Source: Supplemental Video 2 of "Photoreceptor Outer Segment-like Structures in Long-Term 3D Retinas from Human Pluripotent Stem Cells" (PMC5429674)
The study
The authors grow 3D retinal tissue in culture from human pluripotent stem cells (iPSC lines IMR90.4 and EP1, ESC line H7). Dissociated cells, 3,000 per well, are gathered into floating aggregates in round-bottom 96-well plates and differentiated in neural induction medium. Rounded outgrowths on the aggregates are called neural vesicles; they may be retinal or non-retinal neural tissue.

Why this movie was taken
It is a demonstration of a manual step in the protocol, in which vesicles are handled with electrolytically sharpened tungsten needles, used in a scissoring motion. In the protocol this is typically done at day 10-12 of differentiation (as late as day 16). Single panel, greyscale transmitted light, with no fluorescent marker or label. The cell line and exact day filmed are not stated. No clock or scale bar is visible in the frames supplied, and the frame interval is not given; the file has 354 frames.

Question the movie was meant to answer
How are the needles used on an aggregate, and what happens to the aggregate and its vesicles during the handling?

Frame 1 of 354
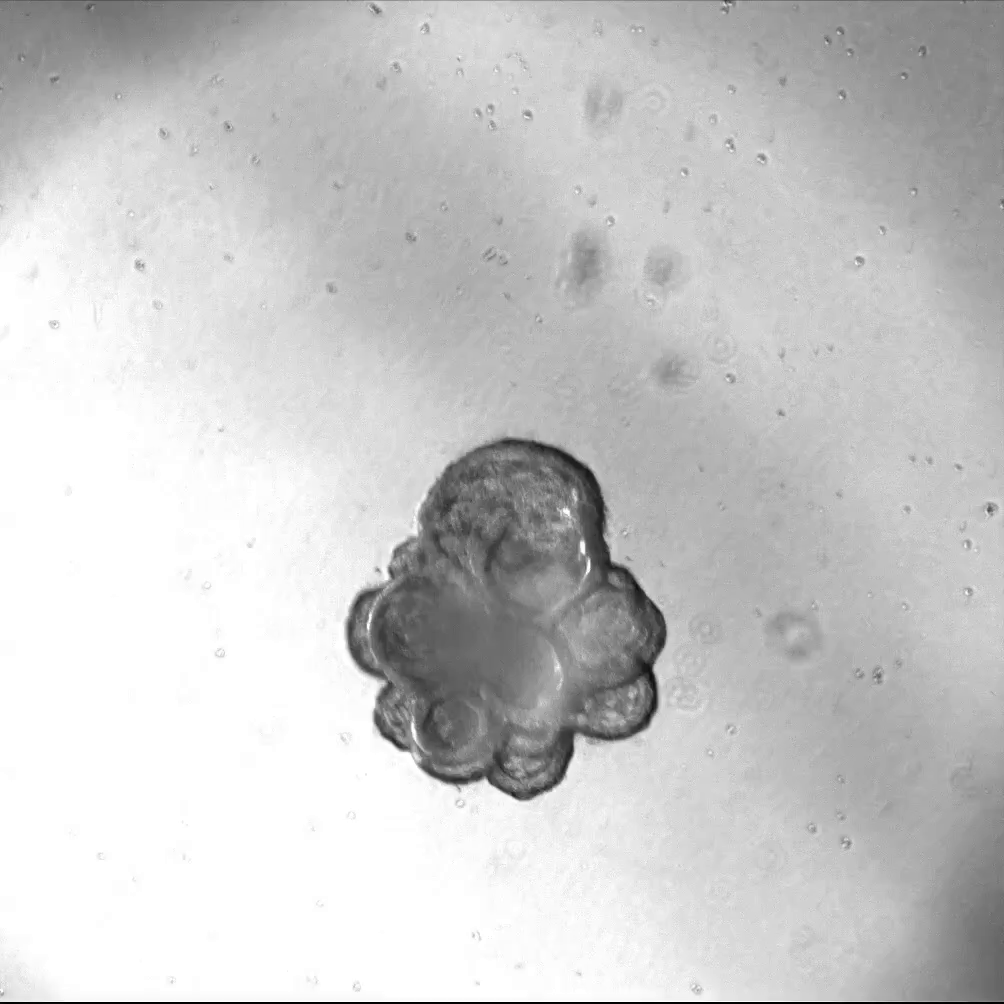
The pluripotent cells in this floating aggregate have reorganised into neural tissue, and the tissue has budded outward into several vesicles that still share one body. In other pluripotent-cell cultures, such vesicles are pseudostratified neuroepithelium: elongated progenitors joined near their apical surfaces by adherens junctions, usually around a lumen, with the basal side facing out. Proliferation, together with apical constriction or fluid pressure, probably bends the sheet into domes. In eye-field tissue, the comparable step is optic vesicle evagination.

Here one large dome dominates one end, and roughly seven or eight smaller lobes ring a shared centre. Smooth, sharply bounded outer margins suggest intact, cohesive epithelium. Bright highlights and a pale sheen lie over the tissue, so part of its light is probably reflected from the surface, and the paleness of some lobes says little about wall thickness or a lumen. Deep clefts between lobes mark where neighbouring vesicles meet, probably the natural places to separate them. Without a marker, retinal and non-retinal vesicles cannot be told apart.

No needle has entered yet, so this is the undisturbed state. The handling will test mechanics: whether junctions and matrix hold the vesicles together, and whether each vesicle stays whole when force is applied between them.

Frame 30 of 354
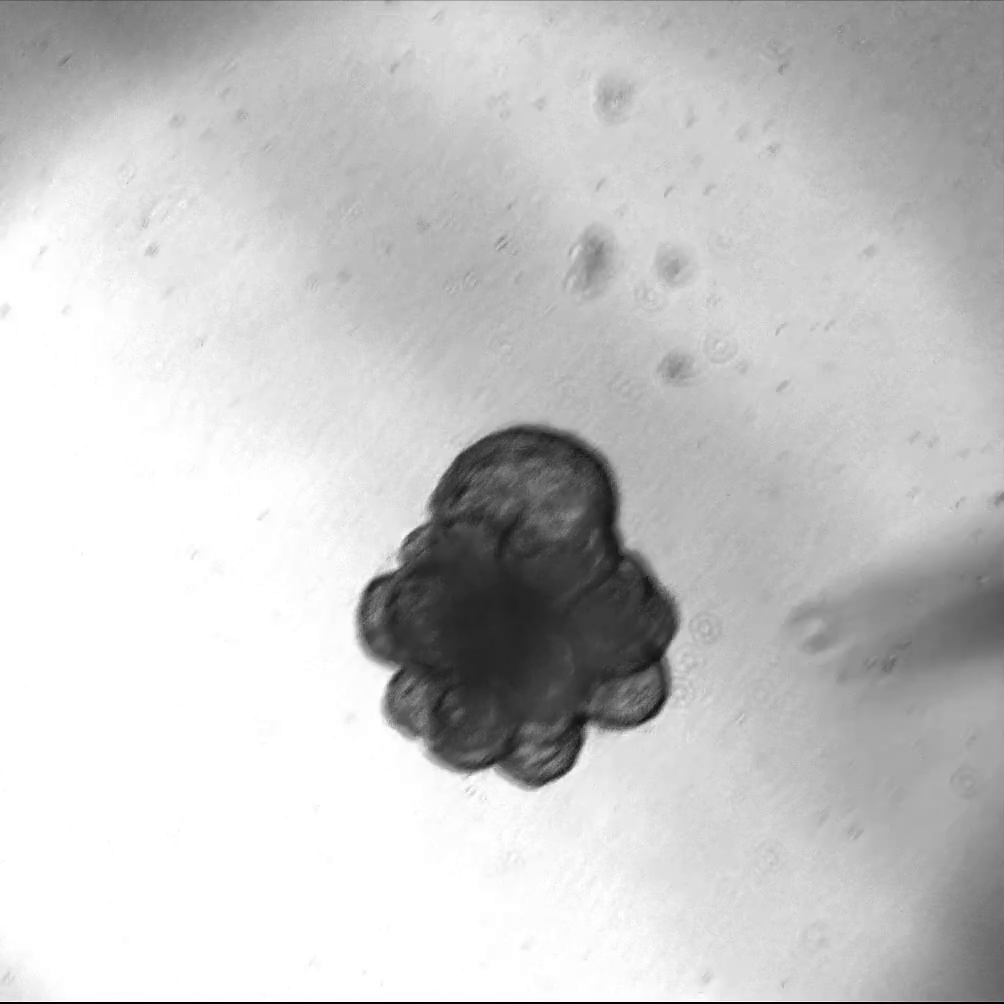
The aggregate is still intact and untouched: every vesicle keeps its outline and its neighbours while a blurred, out-of-focus needle comes in from one side. By the end, the whole cluster has shifted slightly and lost sharpness without changing shape. It moves as one body, so the vesicles are coupled well enough to travel together, although so gentle a movement hardly tests their junctions. Loose particles smear too, so the entering needle has probably stirred the medium around this unanchored tissue, though a nudge to the dish could do the same.

The tissue's darkening is probably a lighting change rather than cell death or compaction: it is over well before the needle appears, the background keeps its brightness and the contours hold. Most likely hands or tools shaded the dish and removed light reflected from the tissue's surface. What remains is mainly transmitted light, and in it the large dome and several outer lobes are clearly paler than the core, consistent with less tissue in the light path there.

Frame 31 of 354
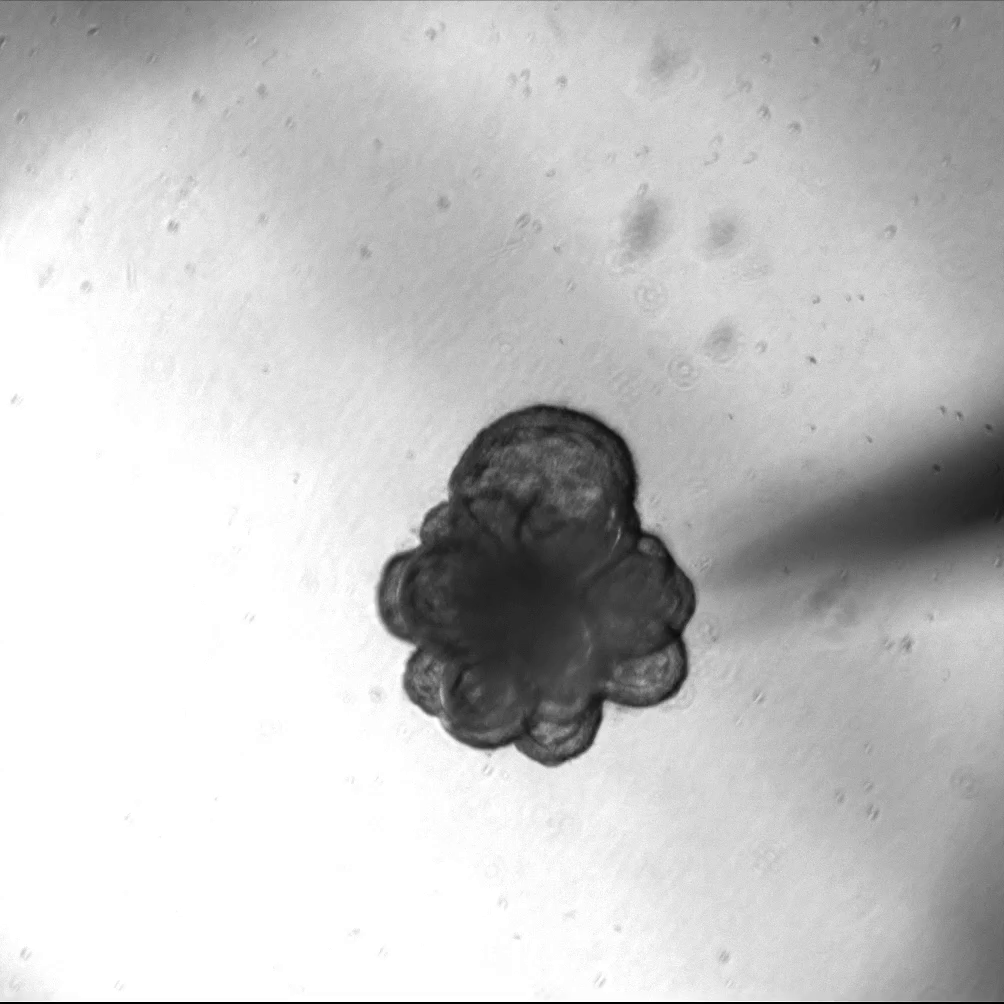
The aggregate is still undeformed, so its tissue has not yet answered any force. It shifts as a rigid body together with fine particles that appear to lie on the dish floor, while some blurred, probably suspended particles travel further. The dish itself was therefore most likely nudged, with the medium still swirling. This weakens my earlier suggestions that stirring moved the cluster and that its shared movement shows coupling between vesicles.

Now sharply focused, the large dome and several smaller vesicles show a curved band just inside the margin, around a more translucent interior. That fits a neuroepithelial wall seen edge-on, perhaps enclosing a lumen, although refraction at a curved surface could contribute. Sharper clefts also reveal a small extra bulge between the dome and the neighbouring side vesicle.

The needle's blurred tip now points at that side vesicle, close in projection but at another depth. The unindented margin gives no sign of contact.

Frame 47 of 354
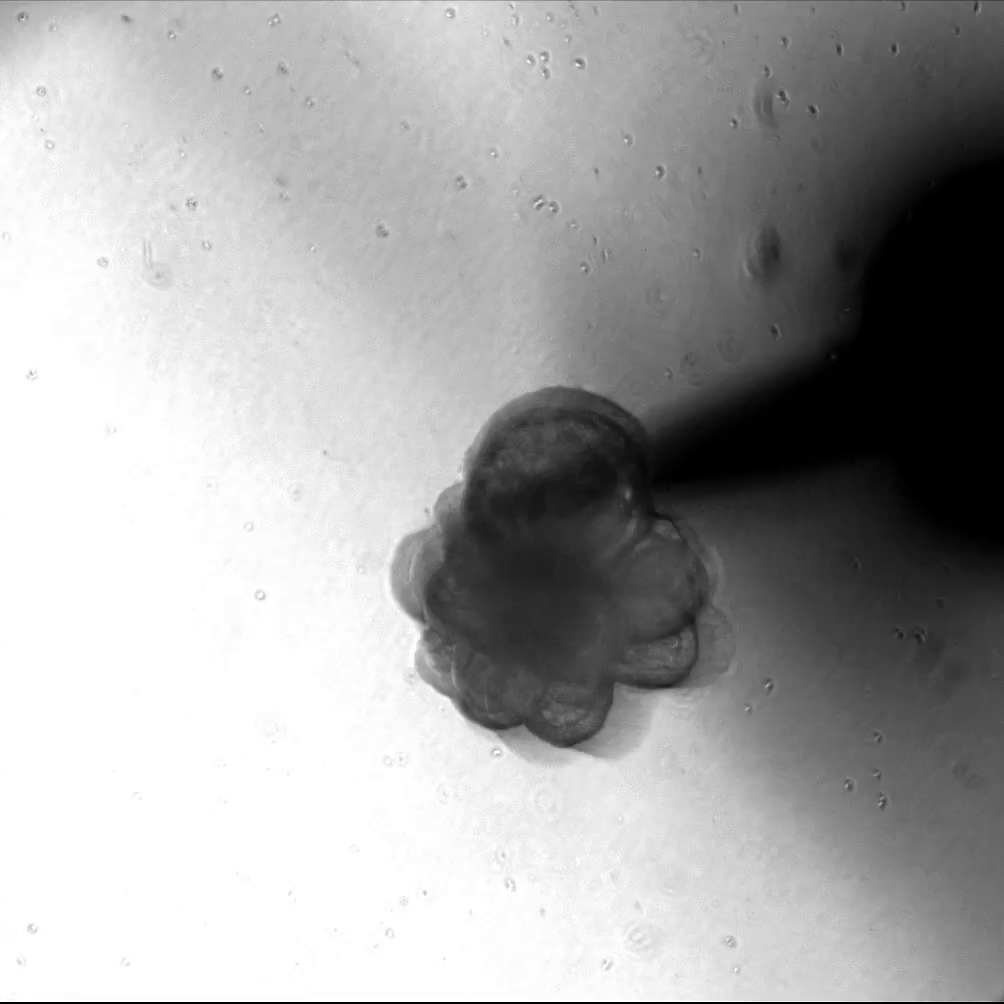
The aggregate now slips as one unit over the dish floor, the first sign that it is not anchored there. Its outline is doubled because two moments are merged in one image, and the two outlines differ by a small shift while the floor particles stay single. Unlike the earlier dish nudge, this movement belongs to the tissue.

The needle first lowers beside the side vesicle, then withdraws and returns to the flank of the large dome, without denting either margin. One outline matches the aggregate's position just beforehand, and the other lies toward the needle's side. A direct push away therefore fits poorly; local flow in the medium or slight sticking to the metal is more likely. Because both outlines keep the same size and arrangement of vesicles, the neuroepithelium and the tissue joining the lobes have not visibly stretched, separated or collapsed. Without anchorage, a small force moves the whole aggregate before it loads the clefts, so cutting will probably need opposing force from a second needle, as in scissoring.

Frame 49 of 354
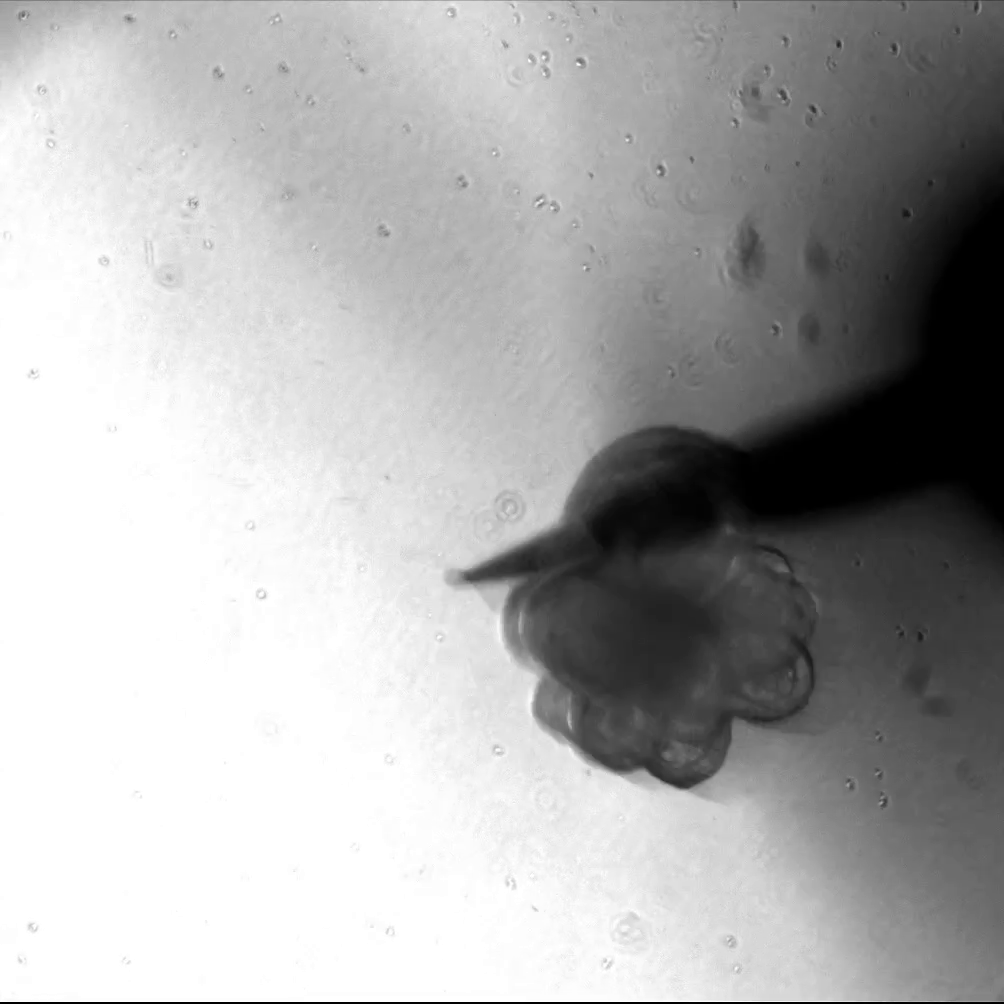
The large dome is now crossed by the needle at its base, where it narrows into the shared body, so the tissue that would have to be severed to free this vesicle lies along the shaft. The tip emerges beyond the opposite cleft. This projection cannot show whether the metal lies above, below or in the tissue, and it hides the neck itself, so a first cut could go unseen.

As the needle sweeps across, the aggregate slides about a third of its width toward the needle's side while the floor particles stay put, confirming that it is unanchored. It moves against the needle's inward direction, so local flow or dragging by adhesion or friction remains likelier than a head-on push. The dome keeps its width and its distance from the far lobes, and the wall bands persist there, so the epithelium shows no net stretch, collapse or tearing. With no visible second needle to oppose it, most of the force has apparently gone into moving the aggregate.

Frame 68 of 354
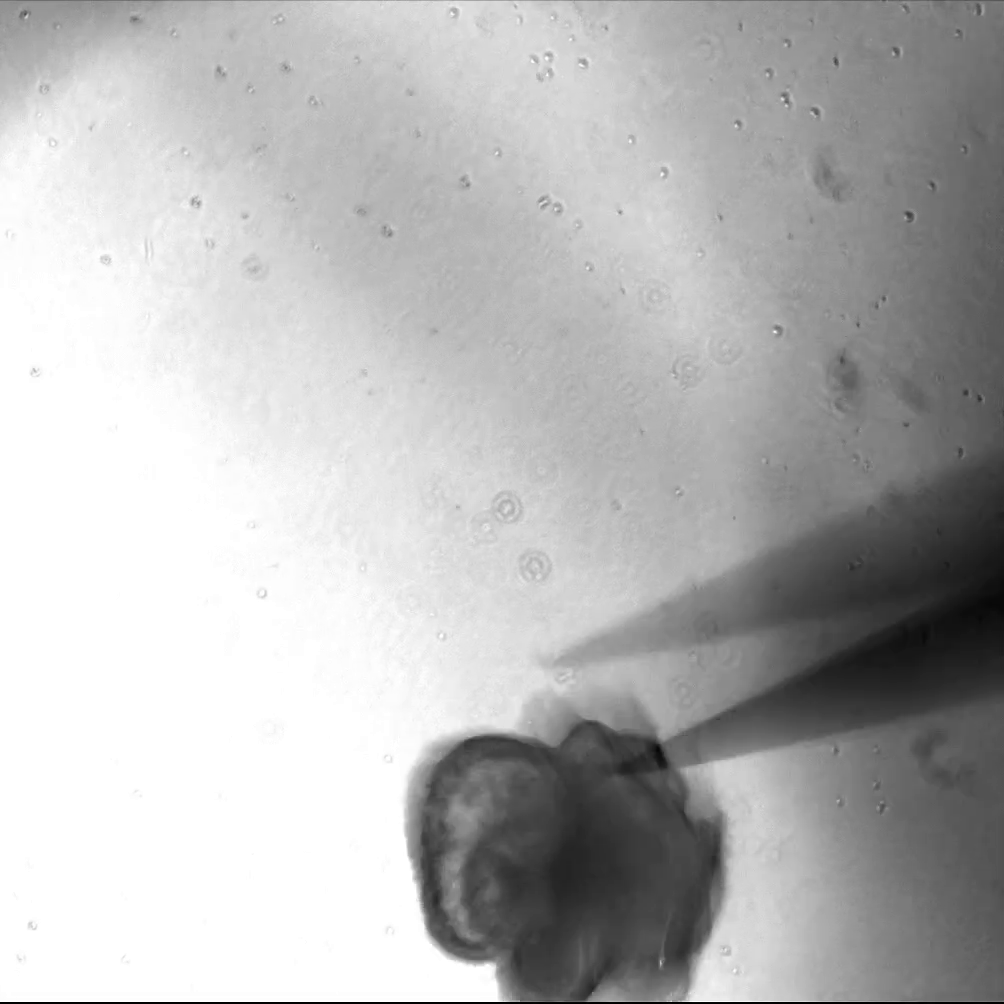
The large dome stays joined to the shared body: once the needle withdraws from across its base, the neck reappears without a visible gap, so that crossing made no evident cut. The aggregate followed the retreating needle, which favours drag by friction or adhesion, although flow could help.

The needle then works at the side-vesicle flank, and the unanchored aggregate moves quickly away from it and turns, carrying what is probably the large dome from the far end to the side opposite the needle. Off-centre force would produce such torque. The lobed rosette now looks more compact, probably because the aggregate has also tipped and its vesicles overlap in projection; nothing visibly detaches. From this angle the probable dome shows a dark rim around a paler, mottled interior, compatible with an epithelial wall around a cavity, though refraction could contribute.

The two parallel, semi-transparent needle shadows accompany a doubled tissue edge, so they are probably one needle at two moments, not opposing blades.

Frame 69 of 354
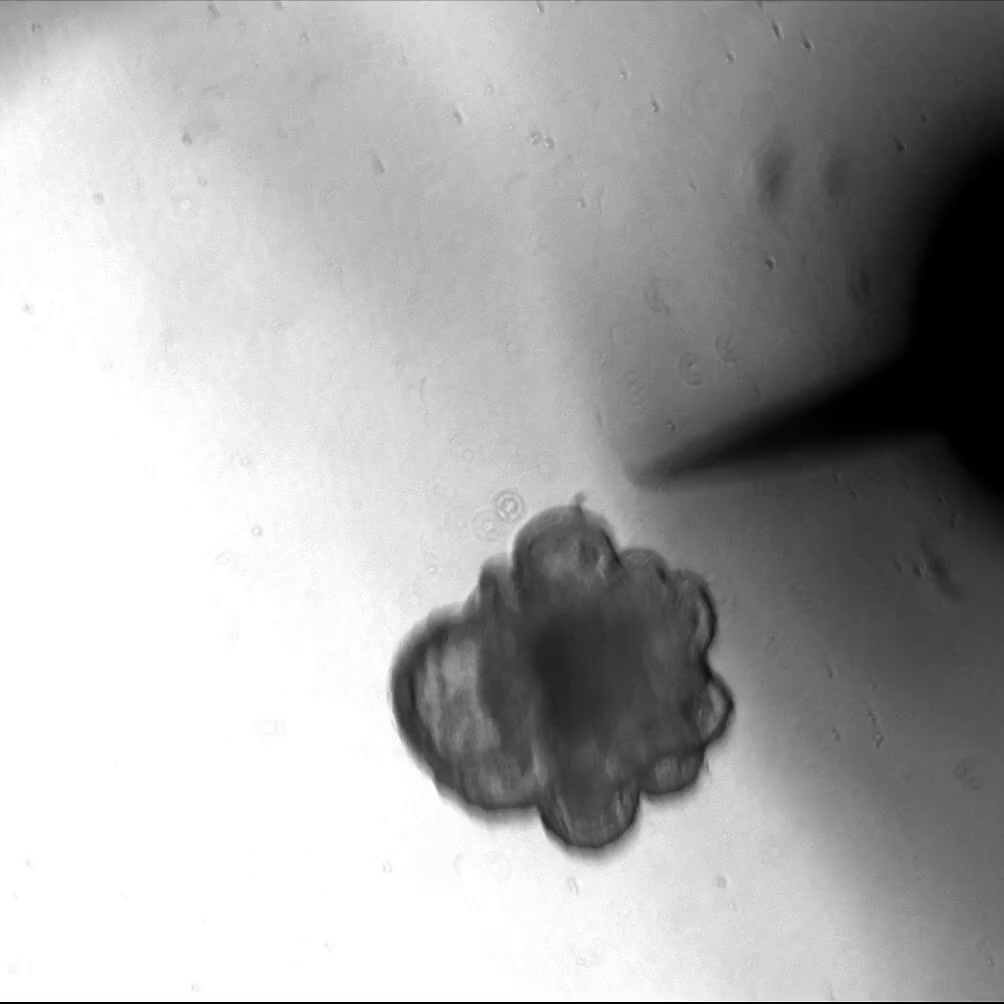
The aggregate has come to lie flatter with its vesicles still joined: the large dome, now opposite the needle, and the ring of smaller lobes are separated by clefts again, with no lobe visibly freed. That spread supports my view that the compact look came from tipping and overlap, though I should add that part of the cluster was also outside the view. Gravity and the end of the needle's push probably let it settle.

Dark bodies apparently fixed to the dish shift together and particles streak, so most of the aggregate's displacement is probably the dish being moved to recentre the tissue, not a fresh push.

The needle has backed off, and the flank it worked on shows no lasting dent or obvious gap, so the epithelium either was barely loaded or recovered elastically. A tiny tag projects from the vesicle nearest the tip; it may be a pulled strand of cells or matrix, or adhering debris. Dark rims around paler interiors persist in several lobes, arguing against gross collapse.

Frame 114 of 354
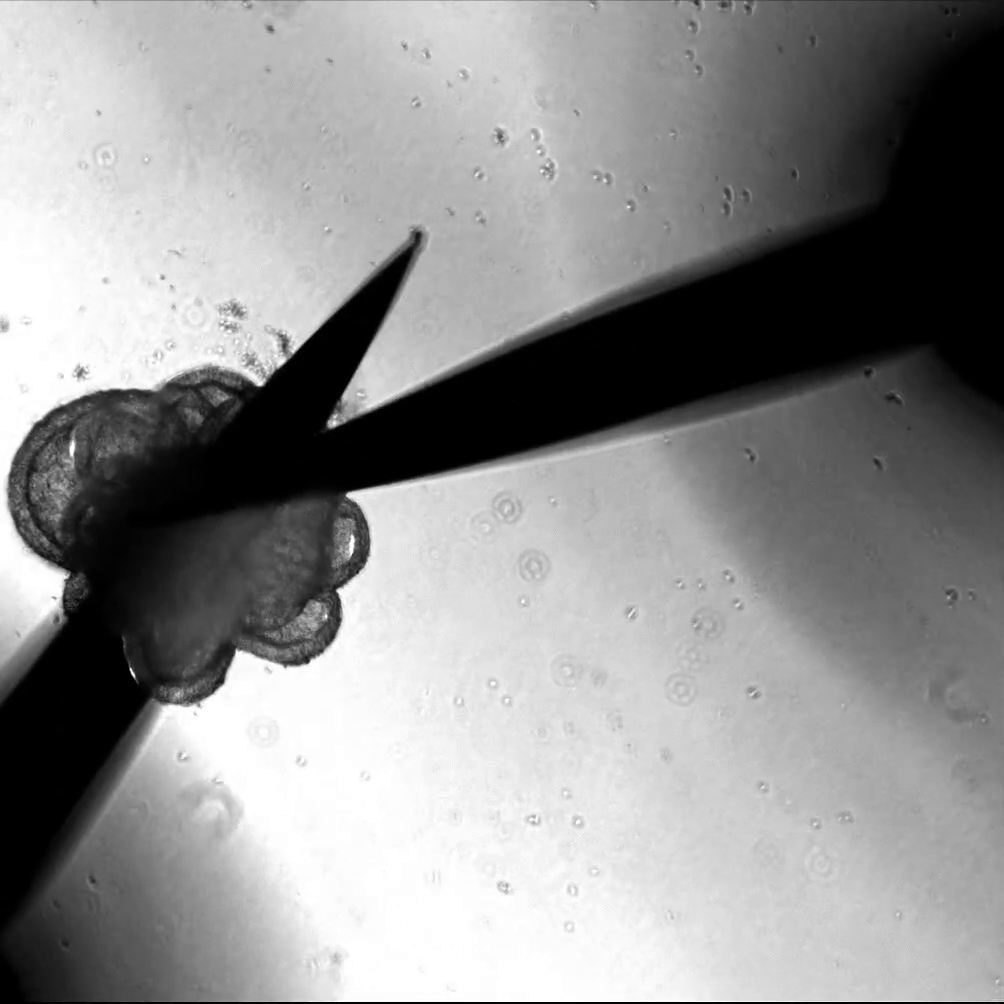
The aggregate is now trapped between two tools, and its tissue visibly gives under load for the first time. The first needle presses in over the body, and the still unanchored aggregate slides toward the needle's side and rolls beneath it, so the dome-side lobes come to overlap with nested wall bands. Its tip ends near the cleft beside the large dome. Tissue and nearby debris then travel with the needle, so much of that travel is probably the dish being repositioned. The second needle arrives from the other side and crosses the first over the shared body, supplying the opposing force I expected.

As the second needle settles, the dome and a small neighbouring lobe shift away from its line, about three times as far as the lobes across it move. This probably strains the junctions and matrix of the shared tissue, although tilting could contribute.

No gap or freed vesicle is visible, but the needles hide the likely cut. Outer walls remain smooth. Clumps beside the aggregate may be shed cells or existing debris.

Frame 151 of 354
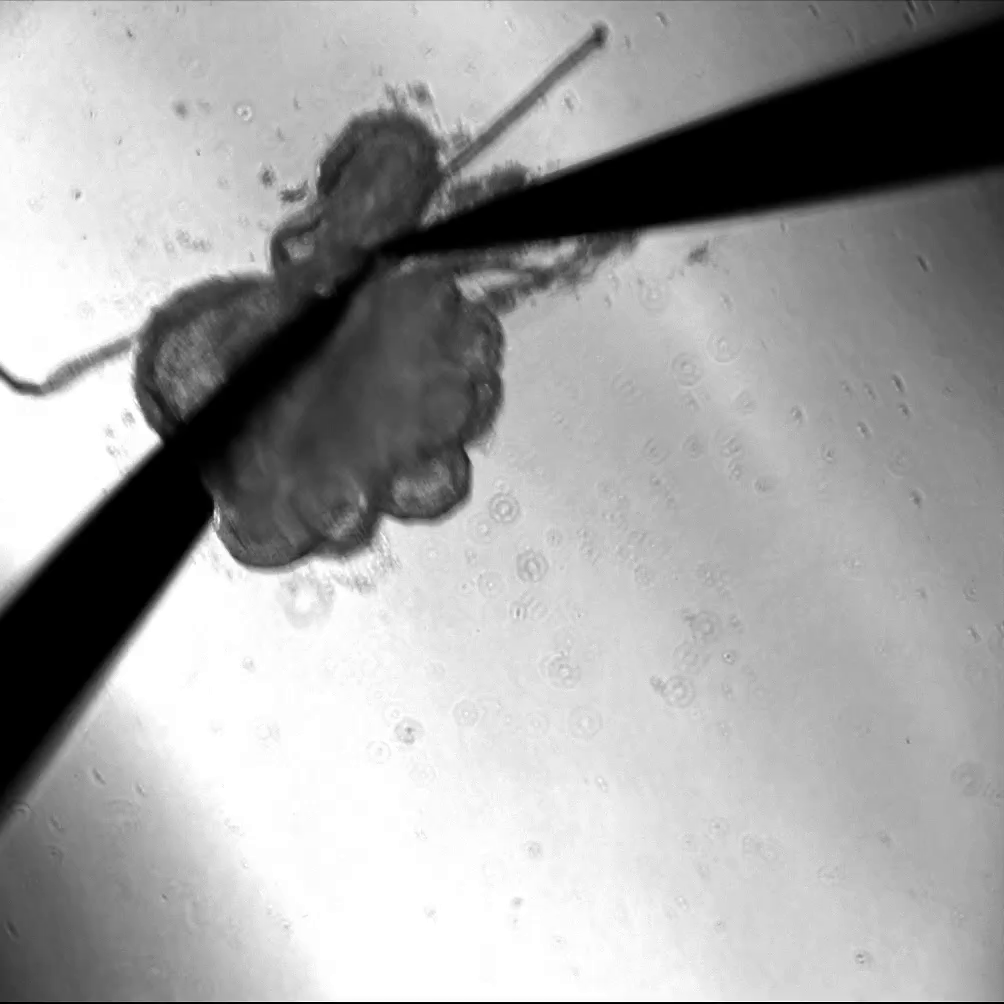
The shared tissue is now failing along a line between the large dome and the lobes just beyond it. The second needle first draws back across the body, then the first needle withdraws, but these strokes free no lobe. The first needle then re-enters over the dome and is drawn back across the second. Late and quickly, one rounded vesicle and a small neighbour shift outward, leaving at most a narrow bridge hidden at the crossing. The dome, which I expected to be freed, still lies against the main body across the second needle's shaft.

Ragged strands now trail from the crossing, probably torn cells and sticky matrix (perhaps with released DNA), as junctions give way under shear. The smooth outer walls elsewhere suggest that damage is concentrated at the cut.

As the shafts retreat, they leave fine lines. One is straight and knob-ended, its knob exactly where the second needle's tip had rested, and it keeps its place among the floor particles. These lines are probably grooves scored in the plastic, so the tissue is sheared against the floor as well as between blades. That would overcome the slipping that spared the unanchored aggregate earlier.

